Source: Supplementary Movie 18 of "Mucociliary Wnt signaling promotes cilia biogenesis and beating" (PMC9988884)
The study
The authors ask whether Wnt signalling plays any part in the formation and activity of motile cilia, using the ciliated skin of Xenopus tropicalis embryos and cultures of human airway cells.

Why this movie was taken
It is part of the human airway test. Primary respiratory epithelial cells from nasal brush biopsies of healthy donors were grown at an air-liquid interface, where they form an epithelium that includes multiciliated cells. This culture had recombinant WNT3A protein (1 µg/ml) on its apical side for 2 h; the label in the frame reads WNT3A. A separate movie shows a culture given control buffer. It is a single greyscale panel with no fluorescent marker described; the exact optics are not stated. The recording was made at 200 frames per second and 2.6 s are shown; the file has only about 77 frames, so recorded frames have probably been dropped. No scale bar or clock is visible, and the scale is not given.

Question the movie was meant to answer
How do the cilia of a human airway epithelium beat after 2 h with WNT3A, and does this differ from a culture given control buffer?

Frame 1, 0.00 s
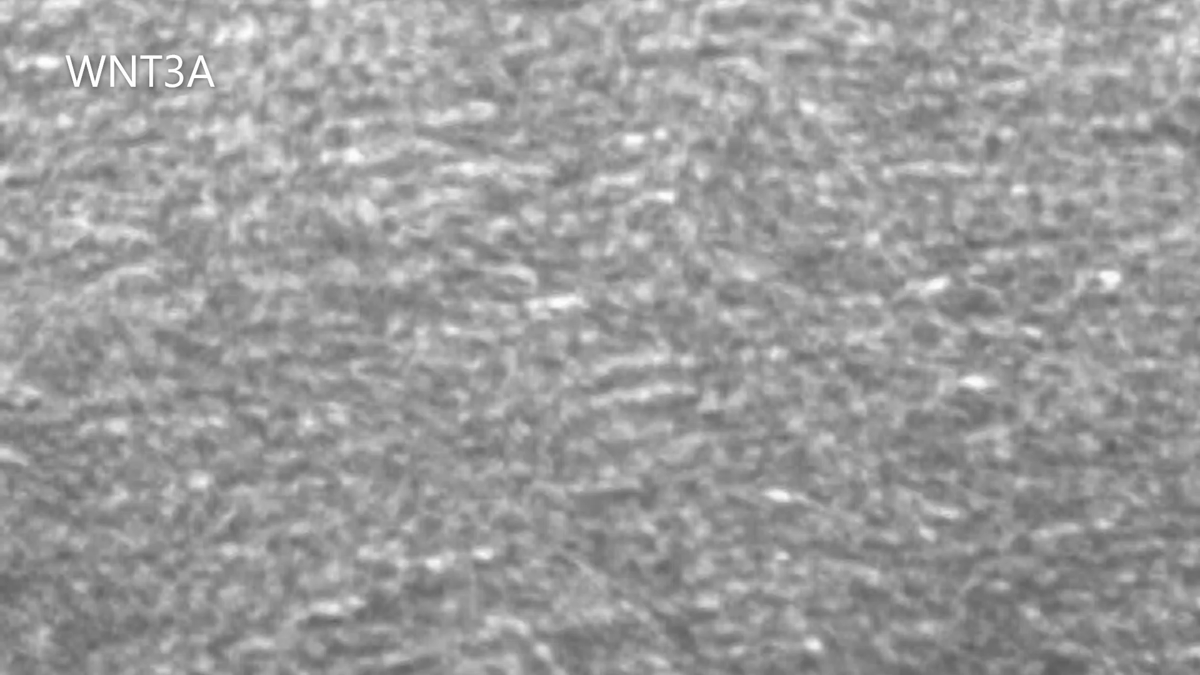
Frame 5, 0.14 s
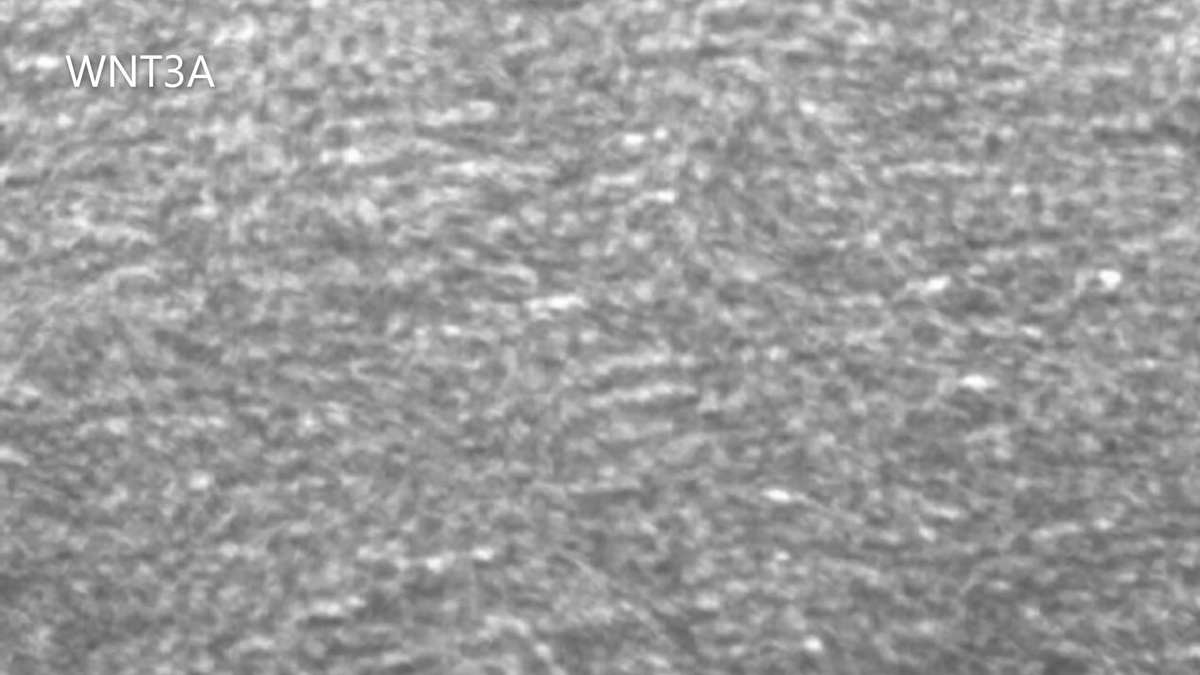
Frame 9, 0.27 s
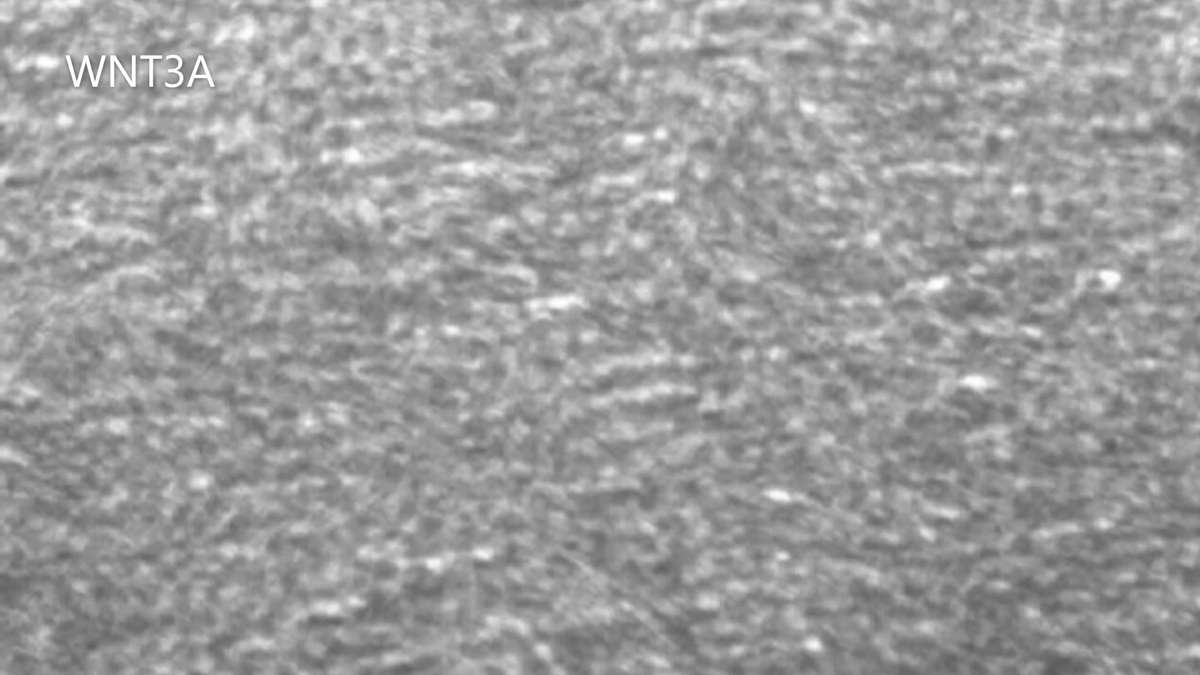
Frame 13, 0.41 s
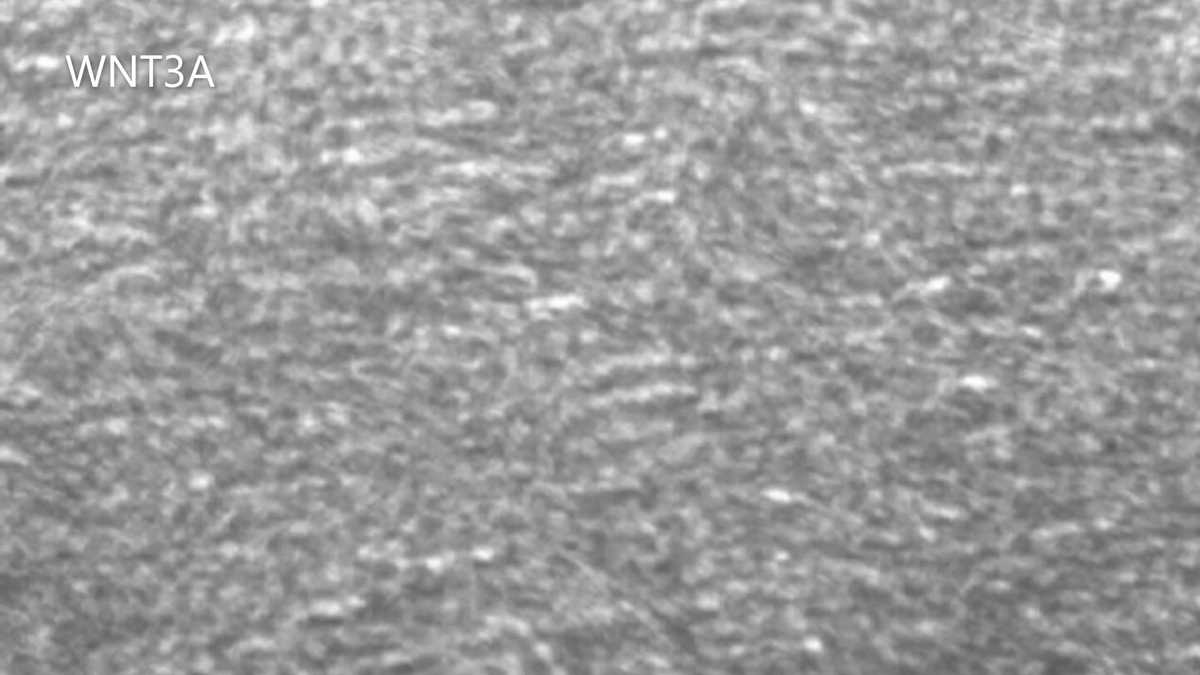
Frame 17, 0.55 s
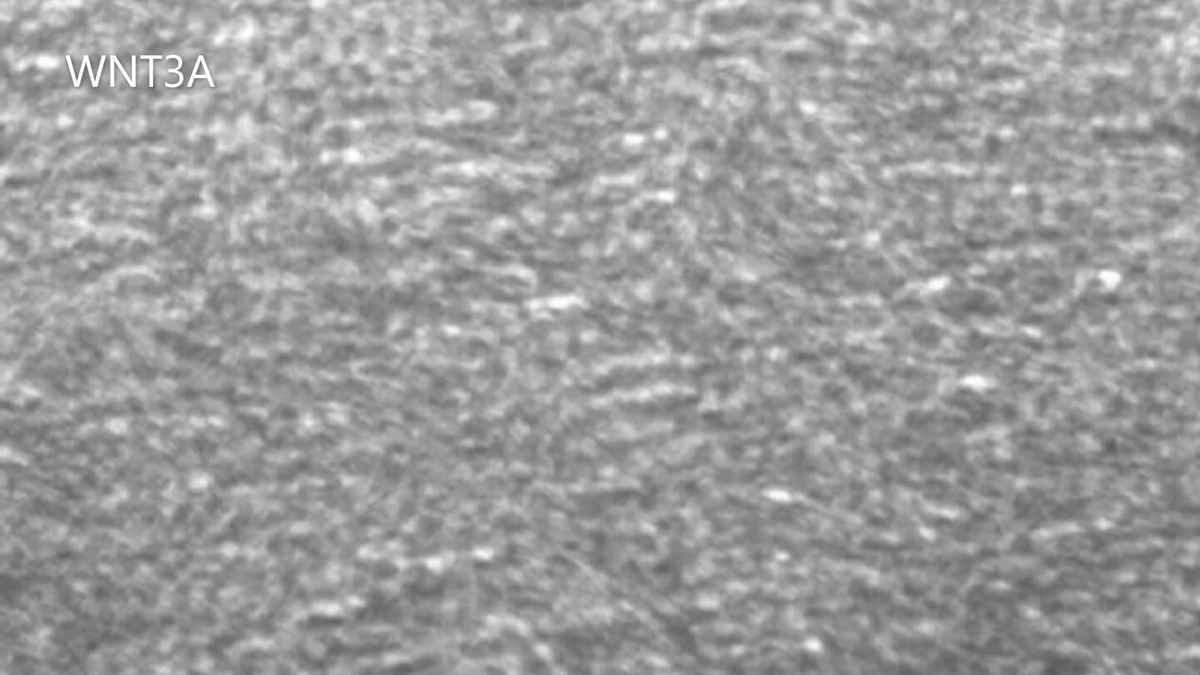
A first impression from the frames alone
WNT3A-treated field flickers at about 12 cycles per second against about 8 in the control field. The notes measured a typical patch at about 12 cycles per second here and about 8 in the control culture, with middle halves that do not overlap (about 11-13 against 7.6-8.4). Two hours is probably too short to build many new multiciliated cells, so a real difference would point to faster strokes of existing axonemes, perhaps through kinase or phosphatase control of dynein. The difference is not a factor of two, so counting two light changes per stroke in one field only would not produce it. It is still one field per condition with no pre-treatment baseline; temperature, donor or culture age could do the same.

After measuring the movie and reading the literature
Airway cilia beat faster after WNT3A: already published
In the one field filmed two hours after WNT3A, human airway cilia beat about 12 to 13 times a second against about 8 in the one buffer-control field, a rise that the source paper itself reports and plots.

The observation is real and is the source paper's own result for this movie. In the WNT3A field, 425 of 465 patches flicker faster than 10.5 cycles per second; in the control field 8 of 465 do. Typical values are 12.7 (quartiles 11.5-13.8) and 8.2 (7.6-8.8), and they hold in both halves of each film. A few WNT3A patches go the other way: 21 of 465 are at or below 8.8. These are patches within one field per condition, so they say nothing about variation between cultures.

The main technical worry was folding. The file keeps about 30 of 200 frames per second, so 12.7 could be a disguised 17.3. Cutting 200 to 30 forces uneven steps of 7, 7 and 6 frames, which leaves a fingerprint. Across the three possible step positions the WNT3A film gives one high ratio and two low ones (1.049, 0.985, 0.988). Simulated 12.7 gives that pattern, and simulated 17.3 gives its mirror image. The control likewise matches 8.2 rather than 21.8. Still, 100 of 465 WNT3A patches lie above 14, where the film is a poor guide.

Cause cannot be read from two fields. There is no before-treatment film, temperature record or human DKK1 movie here. The paper fills part of this gap: inserts were measured at 0, 1 and 2 h, with rises of 40% and 43% reversed by DKK1 (Fig. 4g). Its weaknesses are three inserts from one donor in the plotted panel, overlap of single inserts between arms at about 9.5 at 2 h, a rise of about 1 to 1.5 in control and DKK1 inserts too, and collection without blinding. The Reporting Summary says measurements came from two donors with similar results, which the figure does not plot. Handling or temperature remains a lesser rival, since nasal cultures span 5 to 17 at 37 C.

Faster strokes of existing axonemes fit a change seen within an hour. Kinase or phosphatase control of dynein is untested in human cells, and the authors say so for PP1. The interpretation is therefore partly supported.

One measurement goes against generality: the frog example movies gave 18.9 in control and 18.2 with WNT3A, no rise, though 13.3 with DKK1 added. The WNT3A airway field is also broader in frequency, but most of that follows from everything being faster. The nearest known work is the source paper, and nothing in the main finding is left as new.

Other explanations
1. Folding from dropped frames: about 2%. For: the WNT3A peak lies near the limit and 100/465 patches exceed 14 Hz. Against: the uneven-step pattern and agreement with the paper's 200 fps values.
2. Temperature or handling as main cause: about 10%. For: plates moved between incubator and microscope; nasal cultures range 5-17 Hz at 37 C, and 2-5 Hz at room temperature in a study cited there; control and DKK1 inserts also rose. Against: DKK1 inserts had the same protocol and stayed near 9 Hz. Not tested in pixels.
3. Insert or field variation as main cause: about 10%. For: one field each, and single inserts in the two arms meet at about 9.5 Hz at 2 h. Against: arms start alike at 0 h, cells were randomly allocated.
4. Two light changes per beat in one field: about 2%. Against: ratio 1.55, and both values match the paper's CBF range.
5. New multiciliated cells in 2 h: about 1%. Against: the rise is present at 1 h, and cell number should not set a patch's frequency (inference).
These are about the main cause of this pair and are rough judgements.

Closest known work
PMC9988884 (source, opened, nearest): same experiment and same result, with baseline and DKK1. Nothing is left as new in the main finding. PMC7170879 (opened, passages): Wnt-PLC-calcium axis maintains zebrafish ependymal motile cilia; a maintenance and loss-of-function result, not an acute rise in human airway beat rate. PMC12193728 (opened, passages): human nasal cultures at 5-17 Hz at 37 C, so both movies are ordinary in rate; no Wnt. PMC3626944 (opened, passages): human nasal beat rate with ethanol and acetaldehyde at 24 and 37 C; no Wnt. PMC7218135 (abstract only): other regulators of airway beat rate.

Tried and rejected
Container clock (76/2.6 s) replaced by 30 fps because 512/200 s fits 77 frames. Codec origin of the period-3 pattern: sharpness differs little by phase. My first draft said the folding test fails at wrong step positions; simulation shows that the pattern across all three positions is itself diagnostic. Noise as the source of the difference or the breadth: rejected. Frog movies as a repeat: the example pair shows no rise. Searches found no independent report of a Wnt effect on airway beat rate.

